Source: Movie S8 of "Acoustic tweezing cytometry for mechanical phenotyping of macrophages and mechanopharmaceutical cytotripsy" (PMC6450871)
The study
The authors attach gas-filled, lipid-shelled microbubbles to integrins on cultured mouse peritoneal macrophages through RGD peptide, and push on the bubbles with ultrasound. They compare untreated cells with cells given soluble clofazimine (an antibiotic), polyethylene beads or clofazimine crystals, asking how the cells deform and how they respond to stronger pulses.

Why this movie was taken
It is the untreated control with a bubble in the stronger-pulse series; companion movies show cells with or without a bubble, drug or crystals. This cell has no drug or crystals. Bright field, single panel, no fluorescent marker. The blue arrow labelled MB points to the microbubble. The protocol is ten pulses, one per second, each 500 ms at 0.07 MPa, from a transducer tilted 45°. A printed label gives the time and whether ultrasound (US) is on or off; the clock runs from -1 s to 9.8 s, about 0.1 s per frame. Scale bar 10 µm.

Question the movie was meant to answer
What, if anything, happens to the bubble and to an untreated macrophage during and after repeated ultrasound pulses?

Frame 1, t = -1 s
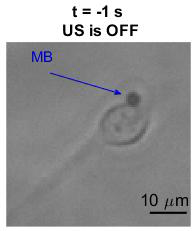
The macrophage here rests before any ultrasound, carrying one gas microbubble at the edge of its rounded body. The body is about 13 µm across with a smooth, intact rim and granular contents, probably vesicles and nucleus. A long, thin process runs more than 20 µm away on the side opposite the bubble, suggesting a polarized cell still anchored to its substrate. The bubble, roughly 4 µm wide, looks dark because gas refracts light so differently from the medium.

RGD peptide on the bubble's lipid shell binds integrins, the receptors that normally grip matrix and, through adaptors such as talin, couple to cortical actin. Sound exerts a radiation force on the compressible gas, so each pulse should pull on this linkage. How far the bubble moves and whether it returns would report how stiff and elastic the cortex and its attachment are. In other cells, such forces can also trigger cytoskeletal remodelling, while stronger bubble activity can permeabilize the membrane or dissolve the bubble.

A single frame shows contact, not bond strength, and cannot tell whether the bubble sits beside or partly above the cell. The membrane shows no blebs or retraction, so this is the undisturbed baseline for ten one-per-second pulses.

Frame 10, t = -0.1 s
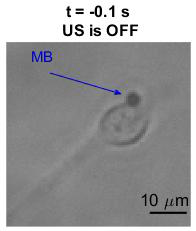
The macrophage and its bubble stay mechanically quiet for the last 0.9 s before the first pulse. The bubble keeps its place and its diameter of about 4 µm, the cell rim stays smooth, and the long process neither retracts nor bends. Slight differences in the granular contents are within image noise, so they are not evidence of vesicle movement.

The stillness strengthens the case that the bubble is held: a free gas bubble this size should rise at nearly 10 µm/s and quickly leave focus. RGD–integrin bonds are the probable tether, although a bubble trapped against the cell or another surface would look the same. Its steady size shows no detectable gas loss before ultrasound, consistent with a lipid shell slowing dissolution.

Rapid movement or shrinkage timed to the pulses would therefore stand out against this baseline. Slower cell behaviour, such as crawling or gradual rounding, cannot be ruled out from under a second of rest.

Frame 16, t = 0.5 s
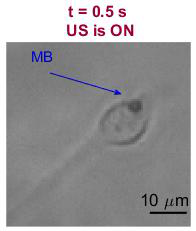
The first ultrasound pulse drives the bubble about 2.2 µm toward the macrophage body, and the contact keeps creeping for as long as the force lasts. The bubble has barely left its resting place at 0 s, is about 1.8 µm inward by 0.1 s and 2.0 µm by 0.2 s, then gains another 0.2 µm at a slowing rate to 0.5 s. Radiation force on the gas is the likely driver. An earlier note expected a pull, but this motion presses the bubble against or over the cell.

A fast step followed by slowing creep is what a viscoelastic bubble–integrin–cytoskeleton linkage gives, as seen in stem cells under similar pulses (PMC10590420), although the bubble may also have rolled to a new contact or met the substrate. The bubble now overlaps the cell outline, and a short pointed edge shows beyond it, either newly uncovered, locally deformed or part of the bubble's optical halo.

The far rim and long process hold still, so the visible response is local and probably passive. The bubble's width has not measurably changed. Recoil after the pulse will test elasticity.

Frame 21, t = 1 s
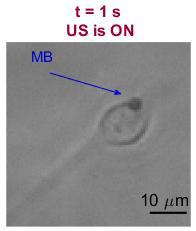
The macrophage lets the bubble creep only partway back once the pulse ends, so most of the push remains unrecovered. The bubble returns about 0.6 µm of its 2.2 µm displacement by 0.9 s: some 0.4 µm within 0.1 s of release, then a slow tail. At 1 s, as ultrasound comes on again, it has just begun to move back inward, by about 0.15 µm.

A quick inward step with a small, slowing recoil suggests a viscoelastic contact. Stretched cortical actin and integrin linkages probably supply the restoring force, while cytoplasmic drag and rearranged crosslinks resist it. Partial recovery after half-second pulses is also known for integrin-bound bubbles on stem cells, where it was read as lasting deformation of the linkage (PMC10590420). The missing recoil could instead mean that the bubble rolled, broke some RGD–integrin bonds and formed new ones; half a second is also too short to prove permanent deformation.

The pointed edge beyond the bubble has faded as the bubble moved outward, favouring local deformation or a focus effect. The body and long process show no retraction or blebbing.

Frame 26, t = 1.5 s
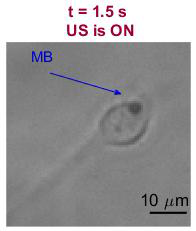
The second pulse pushes the bubble a little under 1 µm further over the macrophage body. About 0.7 µm comes within 0.1 s, and the contact then creeps another 0.2 µm by 1.5 s, less than during the first pulse. The step is less than half the first, yet it carries the bubble past its earlier loaded position by nearly 0.4 µm, because so little of the first push was recovered. The displacement is ratcheting inward.

A viscoelastic cortex could do this if actin crosslinks slip or rearrange under load and half a second of rest is too short for them to recover. The bubble could equally be rolling inward, breaking RGD–integrin bonds behind it and forming new ones ahead, which would need no lasting deformation.

The neighbouring rim shows no clear inward bend; the bubble's optical halo blurs it. The far rim and long process stay put, so the cell is not being dragged, and no blebs or retraction suggest an active response. The bubble looks about 0.1 µm narrower than before ultrasound, perhaps a first loss of gas, although its greater overlap with the cell could cause this.

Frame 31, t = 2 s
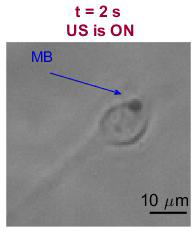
The macrophage gives back more of the second push than of the first. The bubble recoils outward almost 0.6 µm of its step of a little over 0.9 µm, or about 60%, against roughly a quarter of the first. About two-thirds of that return comes within 0.1 s of ultrasound ending and most by 0.2 s, followed by a slow tail. Although ultrasound is labelled on again at 2 s, the third push is not yet visible.

The first pulse therefore probably took up most of the irreversible change, by rearranging cortical actin crosslinks, seating the bubble or recruiting new RGD–integrin bonds, leaving a contact that now responds more elastically. The recoil itself is the same size as the first, so it is the slip that has fallen. Soft materials often precondition this way, but two cycles are too few to be sure. Inward ratcheting continues, with the bubble resting about 0.4 µm further in than before this pulse.

The rim beside the bubble does not measurably rise with it, so the frames cannot distinguish a bubble coupled to cortex from one that rolls. The rest of the cell shows no clear change, and the bubble stays slightly narrower than at the start.

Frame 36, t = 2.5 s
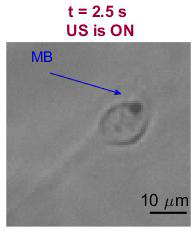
The macrophage yields less to the third pulse, letting the bubble move only about 0.5 µm further over the body, little more than half the second step and a quarter of the first. About 0.4 µm of this comes by 0.1 s, with slow creep of roughly 0.15 µm to 2.5 s. The bubble ends at its second loaded position, so this push mainly retakes the distance just recoiled, and the inward ratcheting appears to be slowing.

That pattern supports preconditioning: the cortex and RGD–integrin contact have probably settled and now cycle more elastically. Actin reinforcement at loaded integrins can stiffen cells, but generally over seconds to minutes, so passive settling or a bubble seated against firmer cell structure is the simpler guess.

The rim beside the bubble shows no resolvable shift with this pulse. The bubble's dark disc is now about 0.2 µm narrower than before ultrasound, while the cell stays equally sharp, so gas loss is possible, though overlap with the cell could contribute. The far rim and long process stay still, with no blebbing or retraction.

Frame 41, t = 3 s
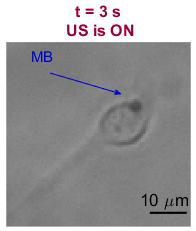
The macrophage now returns most of the third push. The bubble recoils outward about 0.45 µm of its 0.55 µm step, two-thirds of it within 0.1 s of ultrasound ending and the rest as a slow tail. By 2.9 s it rests about 0.1 µm inward of where this pulse began, so the inward ratcheting has slowed sharply without clearly stopping. At 3 s, as ultrasound comes on again, the bubble has just started inward by about 0.1 µm.

Across three cycles the recoil falls only from about 0.6 to 0.45 µm, while the unrecovered part falls from about 1.6 to 0.4 to 0.1 µm. The shrinking steps therefore probably reflect a mostly used-up slip component, such as bubble seating, RGD–integrin rebinding or crosslink rearrangement, rather than a stiffening cortex. A fairly steady elastic element, perhaps cortical actin, seems to remain.

The adjacent rim does not visibly follow the bubble, so its coupling to cortex remains untested. The far rim and process show no active response, and the bubble is still slightly narrower than at the start.

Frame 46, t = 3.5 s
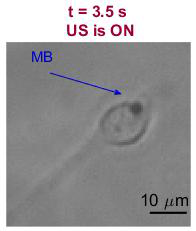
The macrophage gives way to the fourth pulse slightly more than to the third, so its contact with the bubble has not fully settled. The bubble moves about 0.65 µm further over the body, more than 0.5 µm of it by 3.1 s, and then creeps only about 0.1 µm to 3.5 s. Its loaded position lies about 0.2 µm beyond that of the previous pulse. Because the step has stopped shrinking, the cortex shows no sign of progressive stiffening, which fits a nearly exhausted slip component with the elastic part left in place. Cortical actin coupled through RGD–integrin bonds probably carries the load, though a bubble rocking on a fixed contact could look similar.

The faint edge beyond the bubble, which darkened and faded with the first two pulses, now changes little with load. It may be a stretch of cell margin uncovered by the bubble, the bubble's halo or out-of-focus material, so it is weak evidence for local deformation.

The far rim and long process stay still, without blebs or retraction. The bubble holds the slightly smaller width it had after the second pulse.

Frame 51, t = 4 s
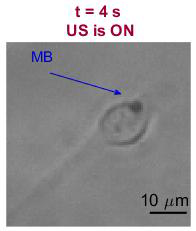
The macrophage again returns only part of the push, with the bubble recoiling outward almost 0.5 µm of its 0.65 µm step by 3.9 s. About 60% of this comes within 0.1 s of ultrasound ending and most by 0.2 s, followed by a small slow tail. At 4 s, as ultrasound comes on again, the fifth push has barely begun.

This recoil is similar to the third and only a little smaller than the first two, so the elastic element, probably cortical actin held through RGD–integrin bonds, keeps most of its strength over four cycles. The bubble nevertheless rests about 0.15 µm further in than before this pulse. Some slip therefore persists: the contact still ratchets, though about a tenth as much per pulse as at first.

The faint edge beyond the bubble stays much as it was under load, which further weakens local deformation as its cause. The far rim and process stay in place without blebs or retraction, and the bubble shows no further shrinkage during this rest.

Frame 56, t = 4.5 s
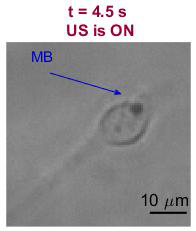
The macrophage yields to the fifth pulse as much as to the fourth: the bubble moves about 0.65 µm over the body. Some 0.4 µm comes by 4.1 s, and the contact then gives a further 0.2 µm, mostly between 4.3 and 4.5 s. The bubble ends about 0.15 µm beyond its previous loaded position, so slip is still adding to the elastic cycle. Slow yielding under a steady push points to a viscous or rearranging component beside the spring-like one, such as slipping actin crosslinks or RGD–integrin bonds that break and re-form; a bubble edging into a new seat would look the same.

The repeated step size gives no sign of active stiffening, which at integrins should make the steps smaller.

The rim beside the bubble does not visibly follow it, so coupling to the cortex stays unproven. The far rim stays put without blebs or retraction, and the bubble keeps the slightly reduced size it had a second earlier. Blurred shadows shift around the long process, probably out-of-focus material rather than process movement.

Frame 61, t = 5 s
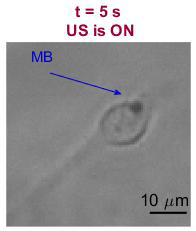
The macrophage returns about 0.5 µm of the fifth push of 0.65 µm, leaving the bubble resting roughly 0.15 µm further in. About two-thirds of that return comes within 0.1 s of ultrasound ending and nearly 90% by 0.2 s, with a small tail to 4.9 s. At 5 s, as ultrasound comes on again, the bubble has moved inward by less than 0.1 µm.

The recoil matches the last two, so the fast elastic element, probably cortical actin pulling through RGD–integrin bonds, is holding up. The unrecovered part is small but real and has been similar for three pulses, which makes slow continuing slip likelier than a fully settled contact. A bubble rocking inward on its seat could still behave this way.

Halfway through the protocol, the tether shows no sign of failing: the bubble remains attached. It is now about 0.3 µm narrower than before ultrasound, a change that neighbouring intervals barely show. The far rim keeps its shape without blebs, and the process does not retract, so no active response is visible.

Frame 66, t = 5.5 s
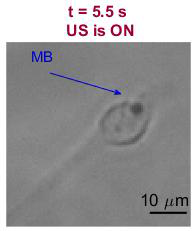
The macrophage yields less to the sixth pulse than to the fifth, but the bubble arrives at the same loaded position. It moves just under 0.5 µm further over the body, about 0.3 µm of it by 5.1 s, and then creeps another 0.15–0.2 µm to 5.5 s. This is the first pulse since the third that does not carry the bubble deeper.

A fixed end point with a shorter stroke means the bubble started further in, not that the contact resists more strongly. Cortical actin linked through RGD–integrin bonds may be balancing the radiation force here, or the bubble may be meeting something firm, such as denser cell structure or the substrate. The slow part of the approach shows that the contact still has a viscous element.

The far rim keeps its shape without blebs or retraction, so the response still looks local and passive. The bubble stays attached and is slightly narrower than a second ago, which may mean that each pulse drives out a little gas.

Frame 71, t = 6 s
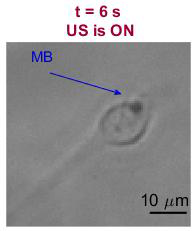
The macrophage gives back nearly all of what the pulse took, so the sixth cycle almost closes. The bubble recoils about 0.45 µm outward after a step just under 0.5 µm, with about half within 0.1 s of ultrasound ending and the rest as a slow tail through 5.9 s. At 6 s, as ultrasound comes on again, it has moved inward by less than 0.1 µm.

The recoil is only slightly smaller than the fifth, so repeated loading has not clearly weakened or stiffened the restoring element, probably cortical actin pulling through RGD–integrin bonds. Its slow tail shows that the contact remains viscoelastic and has not become a purely fast spring. Almost nothing is left unrecovered this time, unlike the previous three cycles.

As the bubble retreats, its dark outline merges again with the adjacent cell rim, which fits a maintained contact, though optical overlap would look the same and bond number cannot be read from it. The far rim and long process stay in place without blebs or retraction.

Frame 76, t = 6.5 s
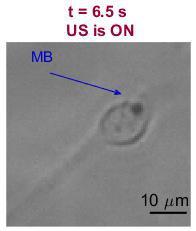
The macrophage meets the seventh pulse as it met the sixth, yielding just under 0.5 µm and stopping at the same loaded position. The bubble moves about 0.35 µm by 6.1 s and the remainder by about 6.3 s, with no measurable creep to 6.5 s. Three pulses in a row have now ended within about 0.05 µm of each other, so the inward limit of the contact has levelled off. Cortical actin coupled through RGD–integrin bonds may balance the radiation force there, although a firm seat under the bubble or a bubble rocking on a fixed contact would look the same.

Active reinforcement at integrins should pull the limit back outward, and failing bonds should let it go deeper; neither is resolvable here, though small opposing changes could cancel.

The bubble's outline separates slightly from the adjacent rim under load, as expected if it shifts relative to that stretch of cortex. The far rim and process stay in place without blebs or retraction, and the bubble stays attached.

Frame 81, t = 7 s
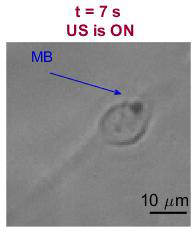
The macrophage returns only about two-thirds of the seventh push, with the bubble recoiling about 0.3 µm outward after a step just under 0.5 µm. Most of this comes within 0.1 s of ultrasound ending and nearly all by 0.2 s. The bubble then rests through 7 s, about 0.15 µm further in than before the pulse; ultrasound is labelled on, but the eighth push is not yet visible.

The last three recoils run about 0.5, 0.45 and 0.3 µm, so the elastic return is now weakening while the loaded position stays fixed. The bubble is in effect settling into its loaded place. Re-seating at a new contact, or actin and RGD–integrin bonds rearranging around the pressed-in bubble, would both do this. A simple loss of driving force would instead make the bubble stop short of its earlier loaded position.

The inward shift of more than 2 µm shows no recovery in these rests, although half-second rests could hide slow recovery. The far rim and process stay in place without blebs or retraction.

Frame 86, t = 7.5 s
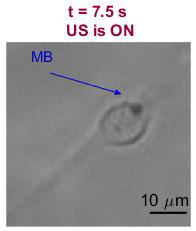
The macrophage takes the eighth pulse with a shorter stroke than the previous three, yielding about 0.3 µm before the bubble reaches its usual loaded position. About 0.2 µm comes by 7.1 s and nearly all by 7.2 s, with almost no creep to 7.5 s. Because that position is reached quickly and then kept, the contact behaves mainly as a fast elastic element, probably cortical actin pulling through RGD–integrin bonds, or as a bubble pressed onto a firm seat.

The stroke is shorter because the bubble began closer to its limit, not because it stopped earlier. That gives no evidence of integrin-driven stiffening, which should hold the bubble further out under the same force.

The cell rim near the bubble shows no consistent change with load, so the local bending of the cortex cannot be read here. The far rim and process show no blebs or retraction. The bubble stays attached, though its disc is now some 0.4 µm narrower than before ultrasound, so slow gas loss is possible.

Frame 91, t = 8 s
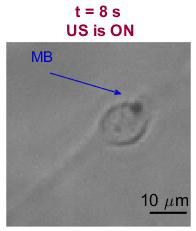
The macrophage closes its eighth cycle, returning essentially all of the push. The bubble recoils about 0.3 µm outward, equal to its step, mostly within 0.1–0.2 s of ultrasound ending, then stays put. Ultrasound is labelled on at 8 s, but the ninth push is not yet visible.

The fast recoil again fits an elastic tether, probably cortical actin pulling through RGD–integrin bonds. Recoils have, however, drifted from nearly 0.6 µm in the first two cycles to about 0.3 µm in the last two. Firmer seating, slight stiffening or a weaker force on the bubble could each contribute. An unchanged loaded position favours seating, because stiffening or a weaker force alone should also move that position outward.

The early inward shift still does not recover, the far rim and process show no blebs or retraction, and the bubble stays attached.

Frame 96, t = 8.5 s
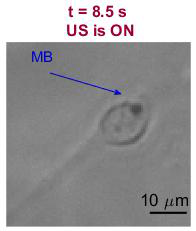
The macrophage yields to the ninth pulse by about 0.3 µm, as it did to the eighth. The bubble moves further over the body almost entirely by 8.1 s and then holds to 8.5 s without measurable creep, so the contact still behaves as a fast elastic element, probably cortical actin pulling through RGD–integrin bonds. It again stops at the position reached since the fifth pulse.

The bubble is slowly shrinking: its dark disc now spans about 3.3 µm, against about 3.8 µm before ultrasound by the same measure, a loss too gradual to see between neighbouring intervals. The cell stays equally sharp, so a camera focus change does not explain it, but overlap with the cell could account for part. Ultrasound is probably driving gas slowly out through the lipid shell, as reported for integrin-bound bubbles on stem cells, where smaller bubbles needed more pressure to move (PMC10590420). Some of the decline in step size may therefore come from a weaker force and need no stiffer cortex.

The far rim and process stay in place without blebs or retraction, so no active cell response is visible.

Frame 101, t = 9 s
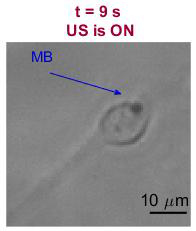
The macrophage returns only about 0.2 µm of the last 0.3 µm push, so the ninth cycle does not quite close. The recoil is over within 0.1–0.2 s of ultrasound ending. The bubble then stays put to 9 s, about 0.13 µm further in than before, where ultrasound is labelled on but the tenth push is not yet visible. Fast return without a measurable slow tail again fits an elastic contact, probably cortical actin pulling through RGD–integrin bonds, although a bubble rocking on a fixed seat is not excluded. The return is now about a third of the first recoil, so the bubble is resting closer and closer to where each pulse holds it.

The bubble's dark disc still spans about 3.3 µm with the force removed. Its smaller size is therefore not just a focus shift caused by each push, which makes some gas loss likelier, though the bubble now overlaps the cell more than it did at the start. No further shrinkage is resolvable during this rest.

The early inward shift remains unrecovered. The far rim and long process show no blebs or retraction, so the cell's visible response is still local and passive.

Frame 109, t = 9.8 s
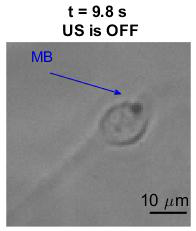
The macrophage yields only about 0.25 µm to the tenth and last pulse, then closes the cycle. The bubble makes most of this step within 0.1 s, holds, and recoils about 0.2 µm within 0.2 s of release, returning to its 9 s position by 9.8 s. Small as they are, both movements keep the fast, spring-like form of the later cycles.

This continues the decline from a first step of 2.2 µm. Early slip, by bubble seating or by rearranged actin and RGD–integrin bonds, probably explains the initial fall. In the later pulses the loaded position stays fixed while the resting position creeps toward it, which favours a bubble settling onto a firm seat. A weaker force on a bubble that has narrowed from about 3.8 to 3.3 µm may add to this; the movie cannot fully separate them.

The bubble ends attached and intact, resting about 2.7 µm inward. The macrophage keeps its roughly 13 µm body, smooth rim and long process without blebs or retraction, so no active response is visible. With only 0.3 s of rest after the last pulse, delayed contraction or slow recovery remains untested.

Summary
A gas microbubble, presumably tethered through RGD–integrin bonds, lets ultrasound load the macrophage locally. Cortical actin probably supplies the restoring force. From -1 to 0 s, the bubble (about 4 µm) and cell body (about 13 µm) were still. The first pulse (0–0.5 s) drove the bubble about 2.2 µm toward the body: 1.8 µm within 0.1 s, then slowing creep. About a quarter was recovered by 0.9 s. The second pulse added a little over 0.9 µm and recoiled almost 0.6 µm. Later pulses produced a fast step, some creep and a partial recoil. Steps fell unevenly from 0.5–0.65 µm in pulses three to seven to about 0.3 µm in the eighth and ninth and 0.25 µm in the tenth. Small inward slip, 0–0.15 µm per pulse, continued throughout. From the fifth pulse the loaded position stayed fixed near 2.9 µm while the resting position crept toward it, so recoil fell from almost 0.6 to 0.2 µm. By 9.8 s the bubble remained attached, resting about 2.7 µm inward and narrowed from about 3.8 to 3.3 µm. The rim beside it showed no consistent pulse-linked movement. The rest of the body and the long process showed no blebbing or retraction.

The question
The bubble moves with each pulse, keeps most of its early inward shift, then cycles with small further slip, without detaching or abruptly collapsing. It shrinks gradually, probably by gas loss. The untreated macrophage yields at the contact but shows no visible active response.

The movie answers clearly for bubble movement and attachment (frames at -1, 0.5, 1, 2, 4.5 and 9.8 s). It answers only partly for the cell: the unchanged outline at -1, 7 and 9.8 s argues against rapid contraction or blebbing. In the companion movie of an untreated cell without a bubble, the cell does not measurably move with the pulses, so the motion here depends on the bubble. Delayed responses, membrane permeability and signalling are untested, with just 0.3 s recorded after the last pulse. One cell cannot establish how untreated macrophages generally behave.

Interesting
1. The contact seems to precondition: unrecovered movement fell from about 1.6 to 0.4 to 0.1 µm in three pulses, then persisted at 0–0.15 µm. In stem cells, integrin-bound bubbles also creep, recover only partly and reach a steadier stroke after the first pulses (PMC10590420). Actin crosslinks may rearrange, or the bubble may roll and re-seat. I am confident in the pattern, not the cause. Labelled actin, a bubble surface mark to show rotation, and several minutes of rest before re-pulsing could separate these.

2. Later strokes shorten while the bubble shrinks. Gas leakage weakens bubble movement in other cells (PMC10590420), and a bubble in the soluble-clofazimine companion movie shrinks similarly, from about 4.2 to 3.6 µm, with under 1 µm of displacement. Shrinkage is therefore fairly confident here. It is probably not the whole explanation for the shorter strokes, because a weaker force alone should leave the bubble short of its earlier loaded position, and it does not. A firm seat is my preferred guess, with low confidence. High-speed sizing at several focal planes, with force recalculated for each pulse, would test it.

3. The cell's visible response stays near the bubble, while the far rim and long process hold still. Adhesion and cytoplasmic drag may confine the strain, or weak strain may be invisible in bright field. Confidence is moderate. Traction force microscopy with calcium imaging, compared with a bubble bound to non-integrin receptors, could reveal hidden force or signalling.

